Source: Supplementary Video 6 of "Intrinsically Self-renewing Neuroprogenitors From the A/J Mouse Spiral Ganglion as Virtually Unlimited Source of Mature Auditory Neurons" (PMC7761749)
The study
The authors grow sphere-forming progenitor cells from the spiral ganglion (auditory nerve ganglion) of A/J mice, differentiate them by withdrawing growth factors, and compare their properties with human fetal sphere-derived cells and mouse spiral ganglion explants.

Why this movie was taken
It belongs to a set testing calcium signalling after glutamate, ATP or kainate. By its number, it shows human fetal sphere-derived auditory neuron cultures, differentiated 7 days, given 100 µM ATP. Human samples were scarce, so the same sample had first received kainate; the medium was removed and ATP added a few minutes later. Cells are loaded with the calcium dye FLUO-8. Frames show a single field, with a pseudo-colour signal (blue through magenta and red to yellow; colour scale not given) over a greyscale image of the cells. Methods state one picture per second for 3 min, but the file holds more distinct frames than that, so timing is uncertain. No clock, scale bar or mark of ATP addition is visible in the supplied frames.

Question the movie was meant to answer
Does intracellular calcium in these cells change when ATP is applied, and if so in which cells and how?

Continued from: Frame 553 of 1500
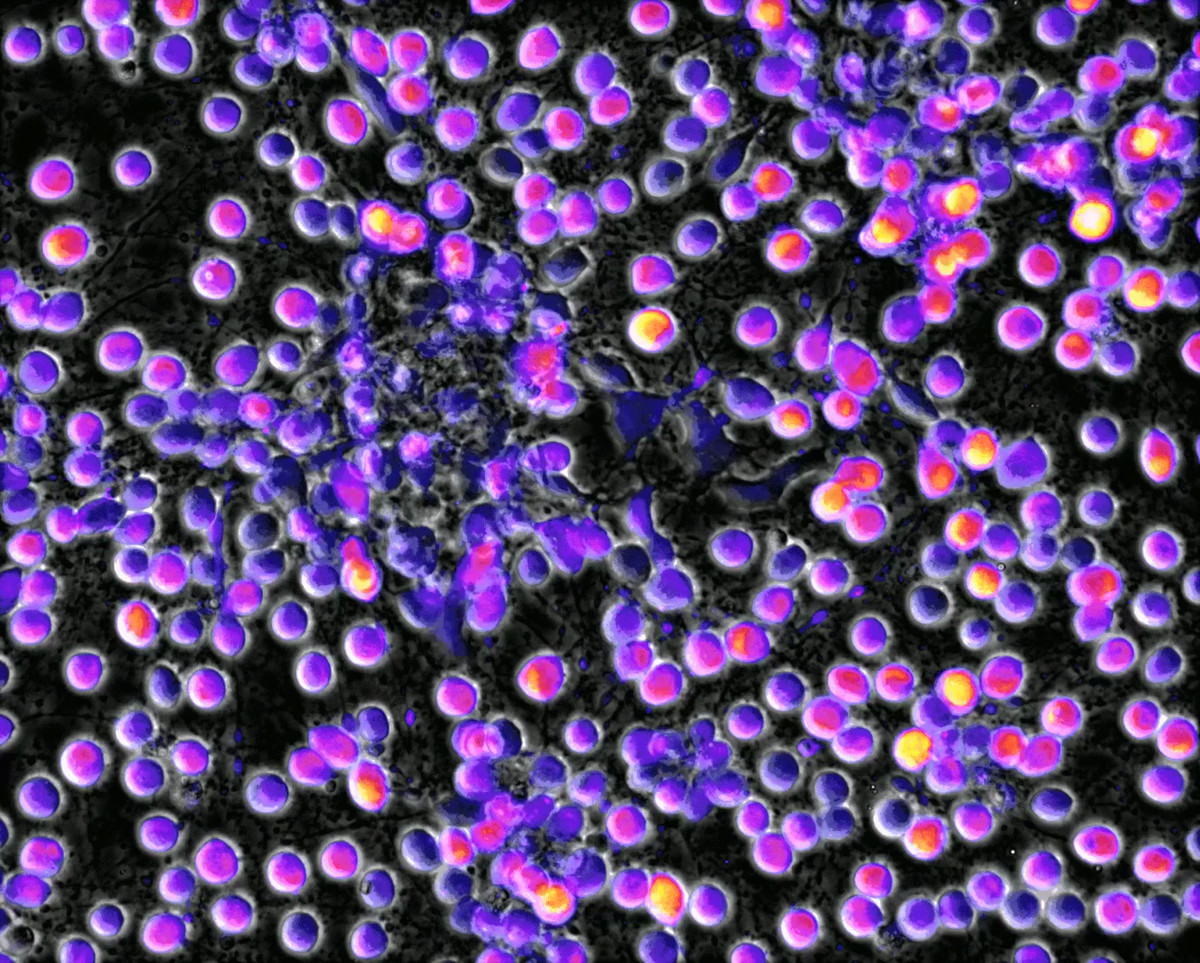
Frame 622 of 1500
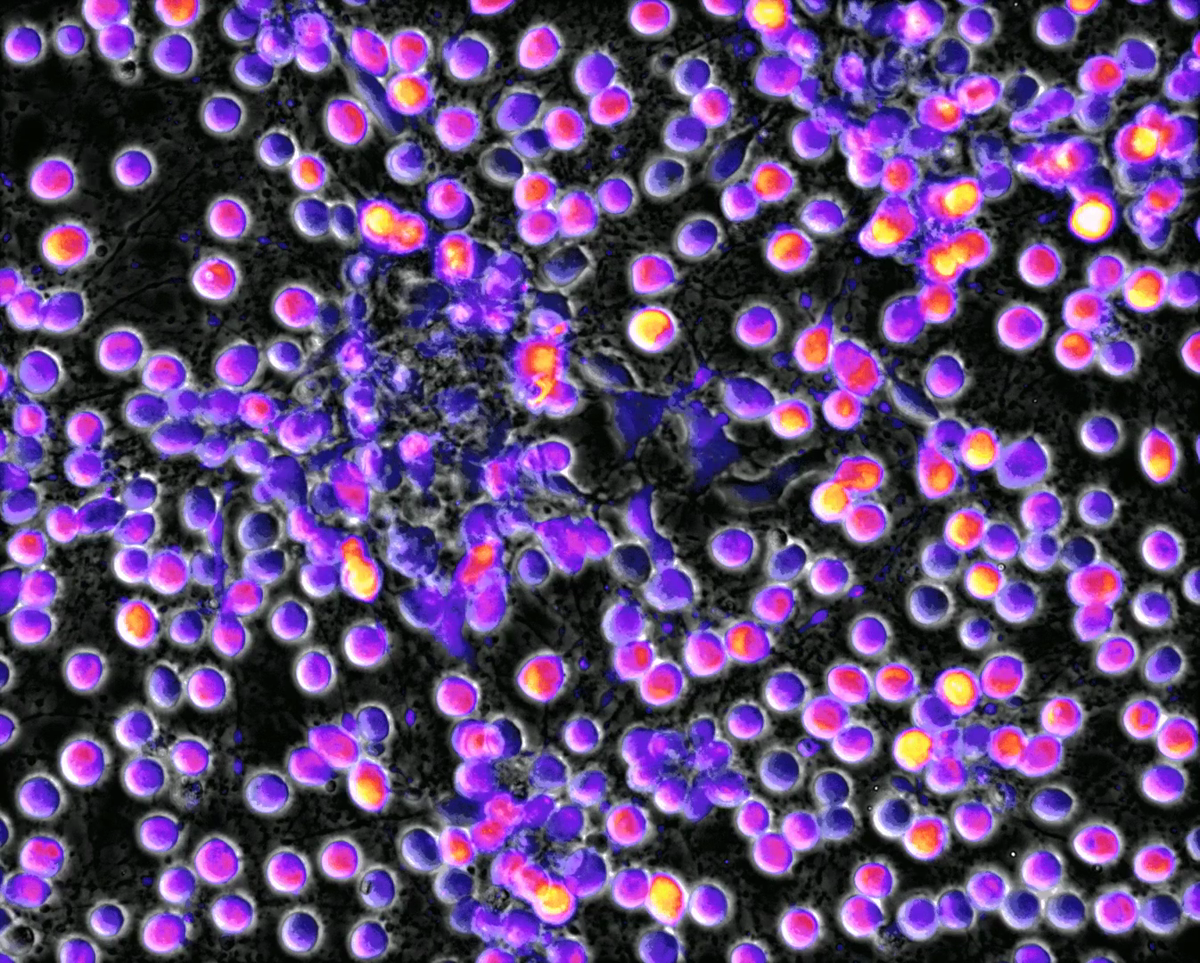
Calcium is still building in the clump and across the culture, and almost no cell has begun to recover. In the central clump FLUO-8 signal climbs further in the same cells: those on its right edge, including a thin curved process, the elongated cell at its lower edge and a nearby pair. The broad process below brightens too, and a flattened cell gains modestly for the first time. Outside the clump about two thirds of the cells rise, most of them only slightly.

Growth without decay suggests lasting entry through P2X channels, or P2Y-driven store release followed by store-operated entry. Flattened and process-bearing cells joining the rounded ones suggests that more than one cell type, perhaps glia included, is involved, though shape cannot prove it. The picture is renewed only about every 50 frames and each cell is redrawn at the same moment, so the abruptness of these gains and their exact synchrony carry no information; the differences between cells do.

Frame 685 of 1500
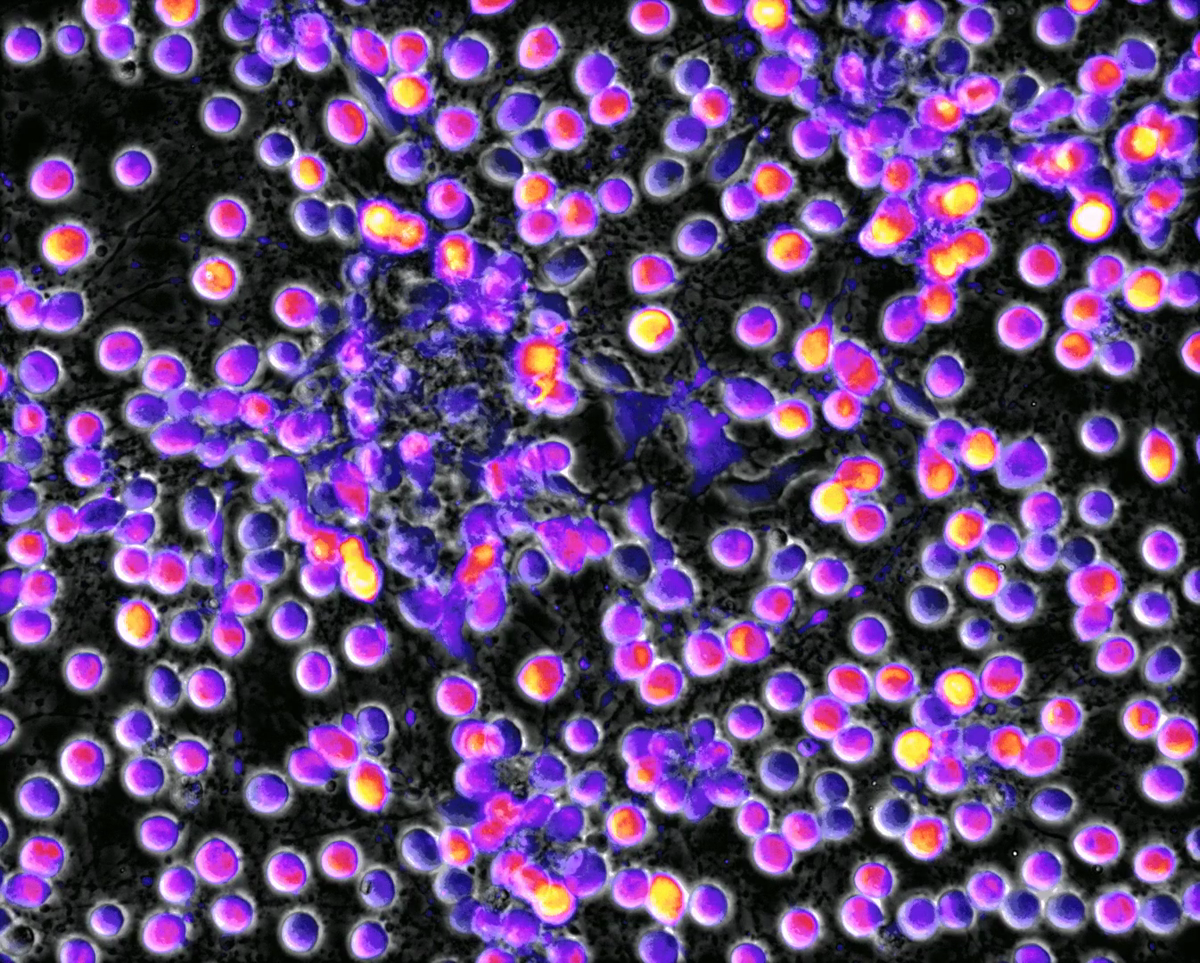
The clump keeps its calcium high and recruits another cell, while about four in five cells across the culture go on gaining. The clearest newcomer touches the elongated cell at the lower edge of the central clump: it was only slightly raised, and its FLUO-8 signal now climbs to high. The right-edge cell enlarges its bright area, a flattened cell gains again, and a cell in the small cluster below the clump joins. Rounded cells on the clump's far side from the loose clusters now gain most often.

Lasting elevation argues against P2X1 as the sole source, because its responses decay rapidly during continued ATP, whereas P2X2 responses are relatively sustained (PMC3774408). P2X2 transcripts are reported in maturing spiral ganglion neurons (PMC12831720), but embryonic mouse ones seem to lack P2X2 (PMC7418533), so its presence in these fetal cells is uncertain; P2Y release followed by store-operated entry would fit as well. The newcomer beside an active cell could reflect local coupling, but distant cells rise alongside it, so differing sensitivity to ATP remains as likely.

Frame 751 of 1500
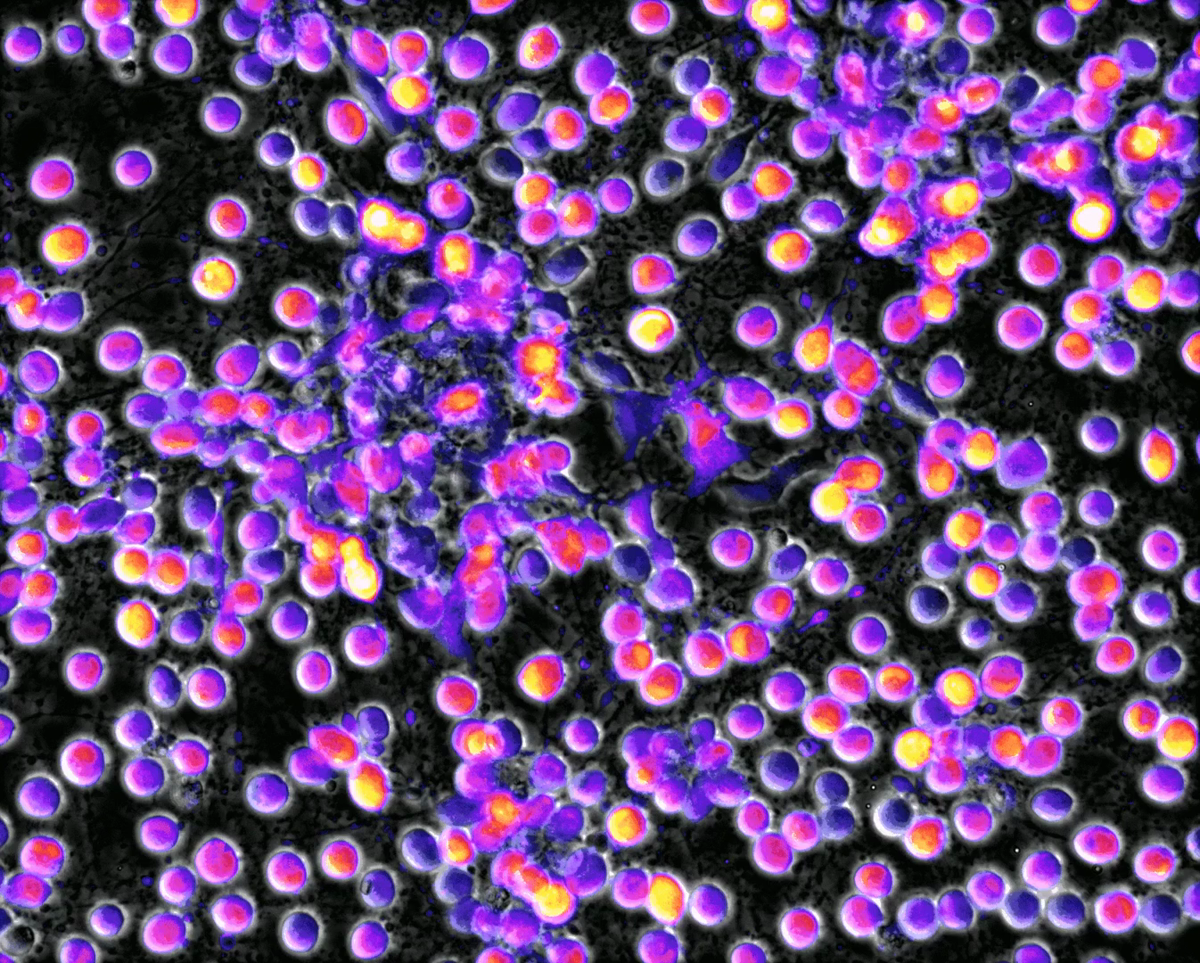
The culture is in its steepest stretch: about 85% of cells gain calcium and nearly half gain clearly, and the interior of the central clump now joins. One interior cell is only slightly raised through most of the interval, then its FLUO-8 signal jumps to high at the end, one of the largest single-cell gains so far. Groups along the clump's right, lower and left margins also rise, as does a group in the small clump below. Rounded cells on the far side from the loose clusters now gain fastest.

The interior cell's late, large rise fits a threshold process, such as IP3-driven release amplified by calcium-induced release. ATP may also have reached it late through packed tissue, or it may be failing to control calcium; the cause is a guess. One flattened cell brightens in two steps, most strongly around its centre, where it is probably thickest, but its flattened neighbour gains only slightly. That argues against strong coupling between them. Each new picture stands for about 50 frames, so the jump's true speed remains unknown.

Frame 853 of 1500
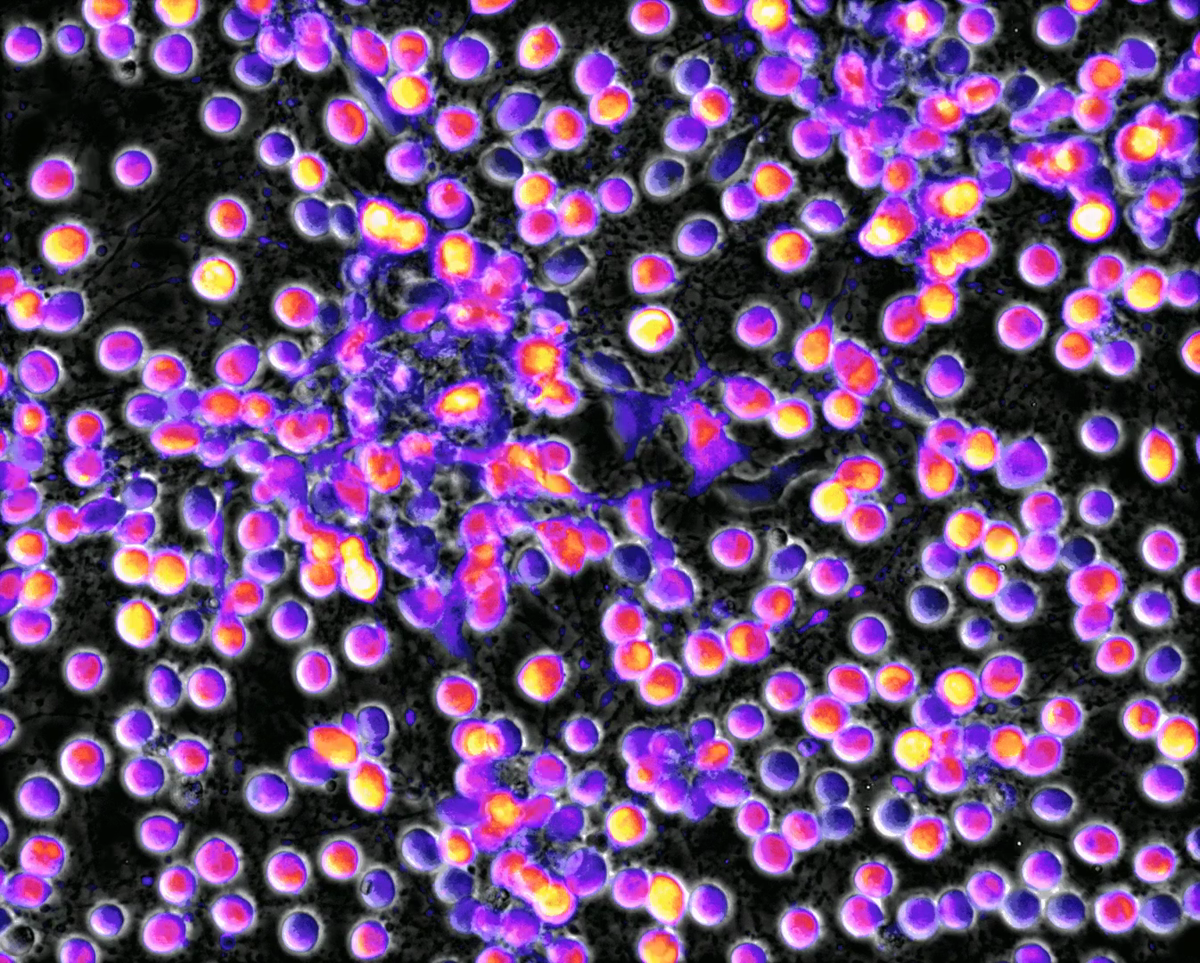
Calcium keeps building across most of the culture, but the balance between its two sides is changing. Rounded cells on the far side from the loose clusters still climb strongly, while many on the loose-cluster side, which rose first, now gain little and a few dip. In the central clump the interior cell climbs again to near the top of the scale and then holds, and a deeper cell in the lower half rises from moderate to high. Late in the interval an elongated cell at the clump's lower right edge brightens along its length. A rounded cell in a loose cluster and one near the lower margin jump sharply.

The interior cell's second climb weakens the idea of a single threshold release; continued entry through P2X or store-operated channels fits better. Failing calcium export, perhaps after kainate, could look the same. A tendency for one side to start and level off earlier would fit ATP or another agent spreading through the medium, but neighbours differ so much that this is only a weak trend.

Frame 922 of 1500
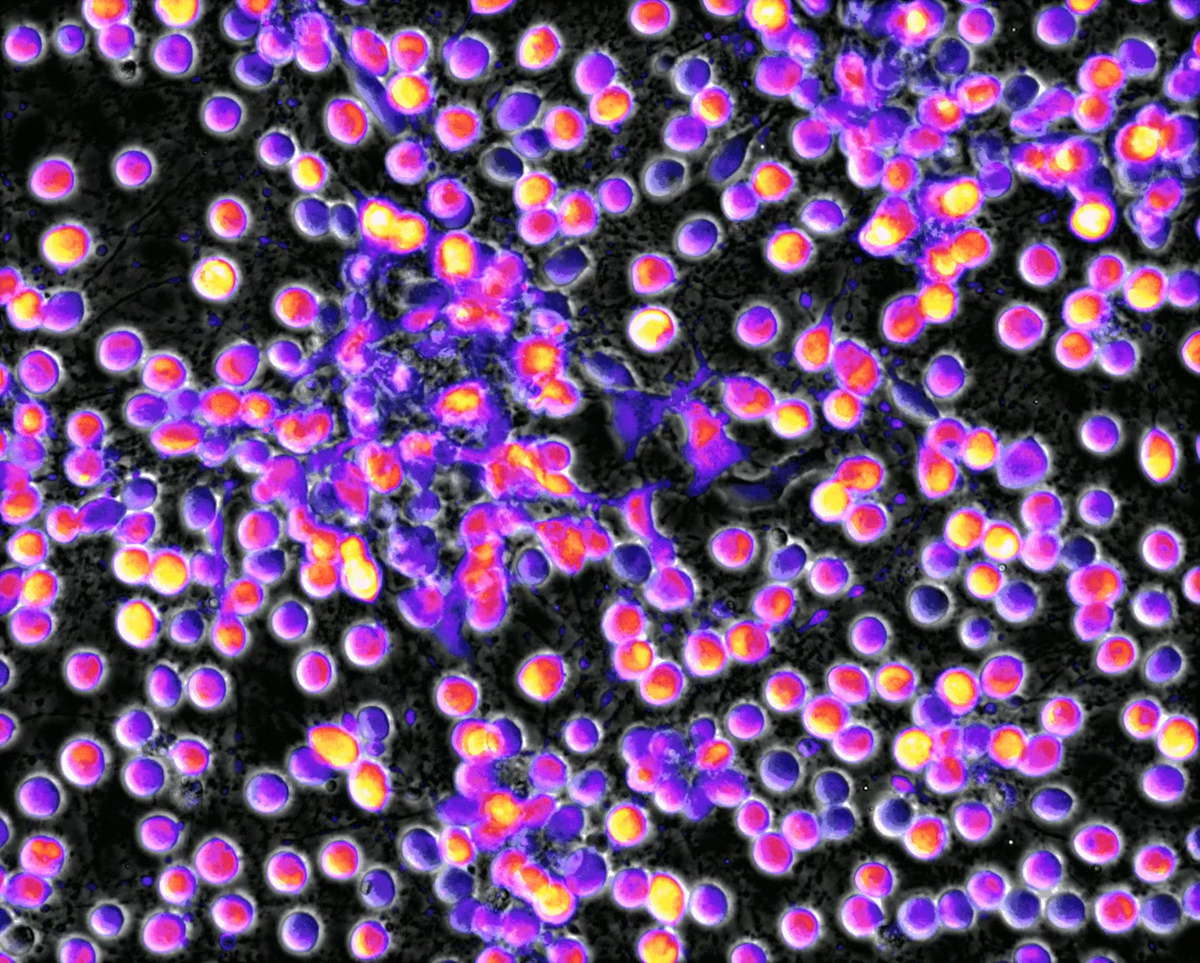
The culture's calcium rise is slowing, and one clump cell shows the first clear sign of recovery. The interior cell that had climbed in two steps loses FLUO-8 signal at the single renewal of the picture within this stretch: its bright area shrinks, although it stays far above its earlier resting level. The elongated cell at the clump's lower edge stays high and the right-edge cell falls only slightly, so bleaching or a focus change across the clump is unlikely to explain the drop.

This cell can probably still export calcium or return it to the endoplasmic reticulum, with entry easing as receptors desensitise or ATP is broken down. That makes failing export less likely for this cell, although dye leak remains possible.

About three in five cells elsewhere still gain a little, more often on the far side from the loose clusters. A cell in the small group below and left of the clump and a far-left cell rise clearly. Such mixed trends suggest that each cell sets its own balance of entry and removal.

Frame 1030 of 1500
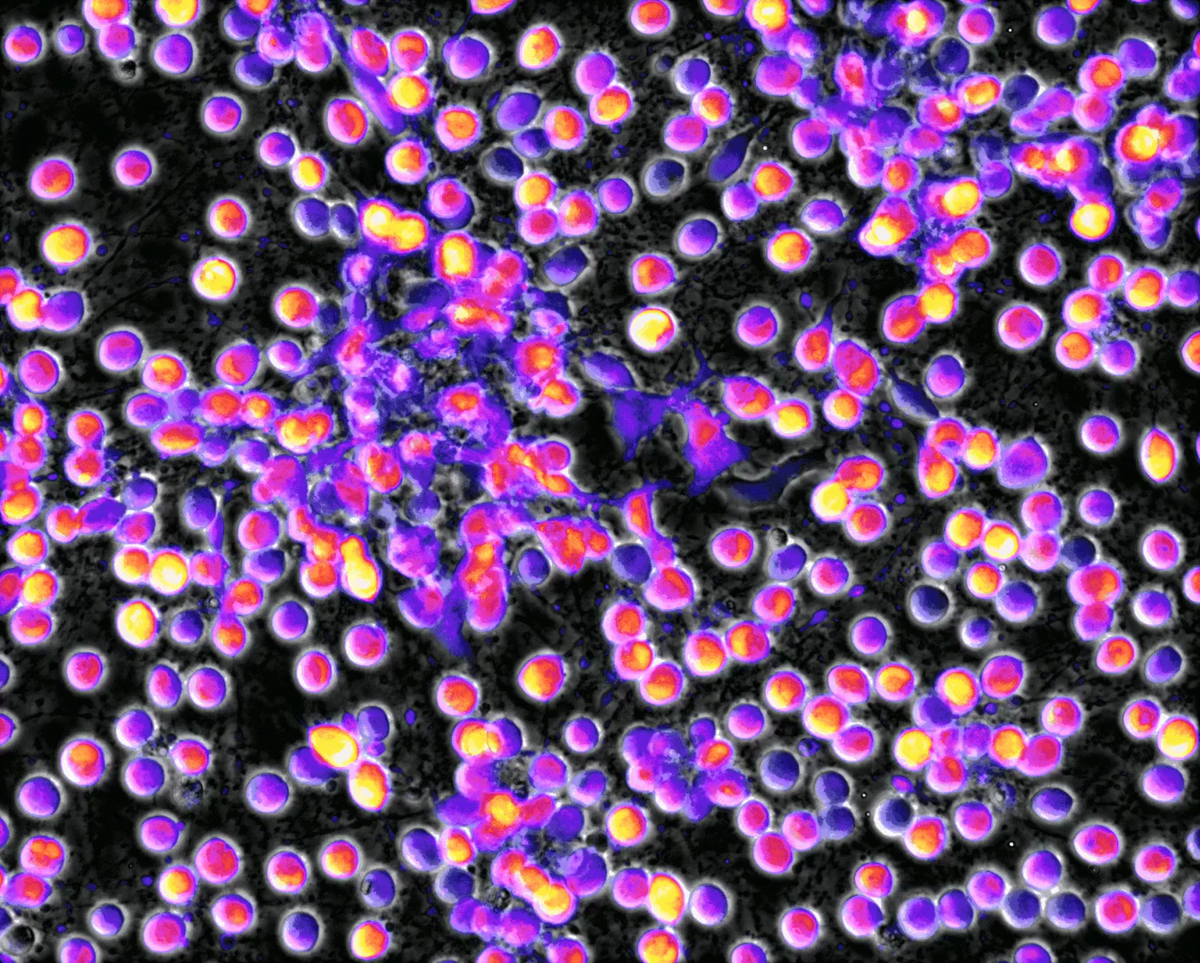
The culture is splitting into cells that are recovering and cells still gaining calcium: about half gain and about a fifth fall. In the central clump, the interior cell keeps losing FLUO-8 signal, and the right-edge cell begins to dim. Over the same interval, a group higher in the clump climbs, as does a cell near its lower margin, and a spindle-shaped cell near the top brightens slightly along its length. The split also runs across the field. Nearly four in five cells on the far side from the loose clusters still rise, while those on the loose-cluster side, which rose first, have on average stopped.

The interior cell's continued fall strengthens the case for working calcium removal, by plasma-membrane export or SERCA uptake, as entry or store release eases. Dye leak cannot be excluded, but opposite trends within one clump make bleaching alone unlikely. Late joiners probably differ in receptor number, ATP access or buffering. The spindle-shaped cell, which may be glial, shows that late responses are not confined to rounded cells.

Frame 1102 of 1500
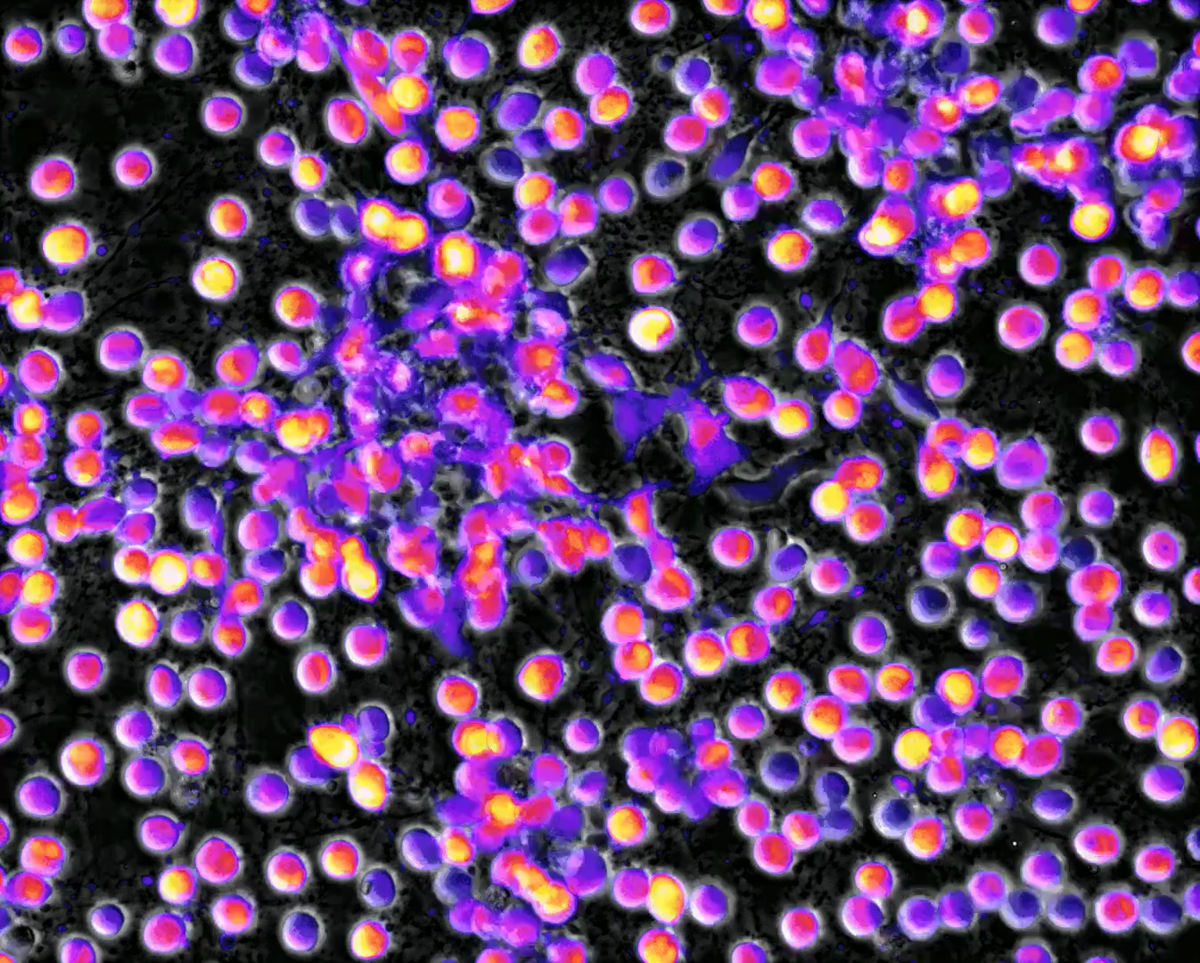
The culture is still splitting: about half the cells gain calcium, about a quarter lose it, and the average is close to its ceiling. In the central clump, the interior cell and the right-edge cell fall a little further, and the elongated cell along the lower right margin fades clearly. Meanwhile the spindle-shaped cell near the top climbs strongly, its FLUO-8 signal now raised along most of its length, and a cell near the clump's lower margin also rises. Losses are commoner on the side of the field that rose first, gains on the other; the brighter flattened cell also dims.

The spindle-shaped cell's second gain makes a lasting calcium response more convincing than a brief flicker. The rounded cell touching it was already high, so coupling to that neighbour cannot be excluded. In the fading cells, receptor desensitisation or ATP breakdown may be letting pumps and exchangers catch up, although dye loss remains possible. In the last frame the greyscale image darkens and its texture shifts, a change in illumination or focus, so small calcium differences there deserve little weight.

